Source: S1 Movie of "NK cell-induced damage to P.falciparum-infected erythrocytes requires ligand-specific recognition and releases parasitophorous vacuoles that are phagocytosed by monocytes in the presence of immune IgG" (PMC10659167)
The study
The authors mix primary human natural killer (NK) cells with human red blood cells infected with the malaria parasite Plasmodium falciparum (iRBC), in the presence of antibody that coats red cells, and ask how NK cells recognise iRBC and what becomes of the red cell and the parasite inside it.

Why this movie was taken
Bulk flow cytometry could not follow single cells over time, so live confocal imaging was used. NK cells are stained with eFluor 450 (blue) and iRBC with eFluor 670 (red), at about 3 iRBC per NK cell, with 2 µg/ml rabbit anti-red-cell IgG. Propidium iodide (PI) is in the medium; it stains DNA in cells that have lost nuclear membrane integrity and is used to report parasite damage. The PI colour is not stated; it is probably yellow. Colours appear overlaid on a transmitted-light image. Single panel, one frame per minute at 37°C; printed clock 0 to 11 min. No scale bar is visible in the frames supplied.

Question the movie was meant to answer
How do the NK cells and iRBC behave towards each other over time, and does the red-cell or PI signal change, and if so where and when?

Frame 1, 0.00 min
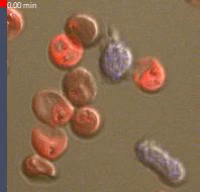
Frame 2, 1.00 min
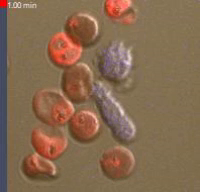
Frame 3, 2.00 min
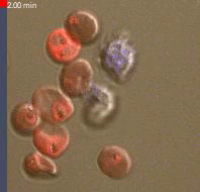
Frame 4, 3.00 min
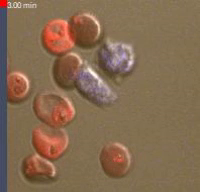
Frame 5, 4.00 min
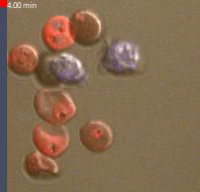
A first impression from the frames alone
Target becomes smoother and rounder as its eFluor 670 falls, but stays dark and thick instead of paling. The frames show an oval target with uneven internal texture and a faint compact dye spot at 1-2 min. At 3 min it is smoother, rounder and evenly dark, resembling the weakly labelled member of the upper pair. At 4 min its exposed part has almost no dye but still looks thick. Membrane attack would let water in and could sphere the cell before it bursts (established principle). Sphering plus dye loss would then mark an early permeability stage before haemoglobin leaves. However, most eFluor 670 is expected on proteins, so it should leave together with haemoglobin, which makes the dark, thick, dye-poor state puzzling. Rolling or tilting under NK pressure could produce the same look.

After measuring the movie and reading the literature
Tilted or lifted red cell probably mimics leakage
A malaria-infected red cell grabbed by a killer cell looks smooth, dark and almost free of dye, but this probably reflects tilting or lifting out of the thin imaging plane, because in a sister movie one red cell beside a killer cell lost its dye in the same way and then showed it again a few minutes later.

No z-stack is available, so the cause in this one target cannot be tested directly. A focus test on it was inconclusive: its exposed edge is normally sharp at 3 min, and softer at 4 min but no softer than a lone NK cell in that frame.

What is seen: an NK cell touches a weakly labelled infected red cell at 1 min. By 3 min the target's texture has fallen from 13.7 to 5.0 and its dye from about 34 to 21; at 4 min the exposed patch has dye of about 3, yet remains dark. Neighbours keep their dye. Rounding is not shown: the exposed arc has nearly the same radius in frames 2-4. At 3 min the dye is lost at one rim (25.5 to 8.9) and not at the top, which suits a tipped cell better than leakage throughout.

Sister movies supply the control, with small counts. Two NK-held red cells in S3 Movie could be followed into a dark, dye-free state, and one of the two got its dye back. That cell went from 14 to 2-5 for four frames and then to 20-29, with darkness almost unchanged and edge sharpness following the dye (r = 0.98, 7 frames). Dye bound to lost protein should not return. The other, the authors' target, lost dye in one frame and was not seen again. One red cell without NK contact also lost and regained dye. Against a focus-only account, a persistently dark S3 cell is sharp with no dye, and the free cell is partly dye-poor in two frames of ordinary sharpness.

In the one clear lysis, S2 Movie, dye halves and the cell pales in the same frame, with about half the red left. A dark, dye-poor stage is absent there. That target rounds slowly beforehand, but rounding starts before NK commitment.

The source paper says ghost formation could not be determined in this movie because the NK cell covered the target. Its electron micrographs already show smooth or rounded NK-bound cells, interpreted as lost cytoskeleton or rigidity. Swelling before haemoglobin release is known for a bacterial toxin.

I conclude that the dark, dye-poor look is most likely tilt or lift out of the imaging plane (about 80%), inferred for this cell and demonstrated as reversible in one NK-held S3 cell. An early-permeability stage is about 5% likely. Summed dye and volume from a z-stack would decide.

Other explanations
A. Early permeability with swelling, dye leaving before haemoglobin: about 5%. For: target later shows PI; S2 target rounds before lysis (aspect 1.22 at frame 1, 1.10 at 49, 1.04 at 81; n = 1); frame 4 edge is not defocused. Against: dye loss at frame 4 is one-sided; S2 dye and darkness change together; the look reversed in 1 S3 held cell; roundness unmeasurable. Needed tests (z-stack, perforin block, small dye) cannot be run here.

B. Frame 5 patch is largely NK transmitted-light shadow: about 10%. For: its darkness (-39) is within lone NK range (-33 to -52) and its edge softness (12.5) matches the lone NK cell (11.2). Against: about twice as wide. Does not explain frame 4.

C. Lysis to a ghost already at 4 min: about 4%. Against: body stays dark, no ghost rim or parasite spot. Later lysis under the NK cell remains possible.

D. Bleaching, gain or splice: below 1%; references flat.

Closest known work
Nearest: PMC10659167 (source, opened). Same cells; joint dye loss and translucency in ghosts; smooth, round, less rigid NK-bound cells in SEM. Left over: only the dark dye-poor frames, which I read as probably imaging-plane loss, so no new biology is claimed.
- PMC6019063 (opened, passages): same group and NK/antibody system; eFluor dyes bind proteins with primary amines; scores cell loss and haemoglobin release. No dark dye-poor stage in the passages read.
- PMC8778525 (opened, passages): bacterial HlyA swells red cells with a lag before haemoglobin release. Same principle, different agent, largely bulk measurements.
- PMC8170093 (opened, passages): perforin/granulysin lysis of infected red cells; no single-cell swelling in the passages found.
- PMC5824807 (abstract opening only): host swelling first in P. berghei gametocyte egress.

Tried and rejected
- Bleaching/gain: references flat.
- Automatic segmentation of the main target for focus: failed, masks merged with neighbours; replaced by free-arc edge steepness, inconclusive.
- First S3 measurement used a box that cut the cell off. I had then quoted 15-25 for frames 28-30; that was wrong (4.0, 6.9, 14.9; the 25.3 belonged to another cell). The re-measurement in a check replaces it, and only frame 30 serves as a before value.
- Focus as a general cause of dark dye-free cells: rejected for the S3 persistently dark cell (r = -0.01).
- Free S3 cell correlation (r = 0.87, 24 frames): weak support only, mask includes red neighbours.
- Target T correlation (r = 0.87, 10 frames): driven by one frame.
- Dark upper cell of the main movie is smooth, dark and weakly dyed throughout without NK attack, so that look alone is not a damage sign.
- S4/S5 red totals: overlapping cells, not counted.

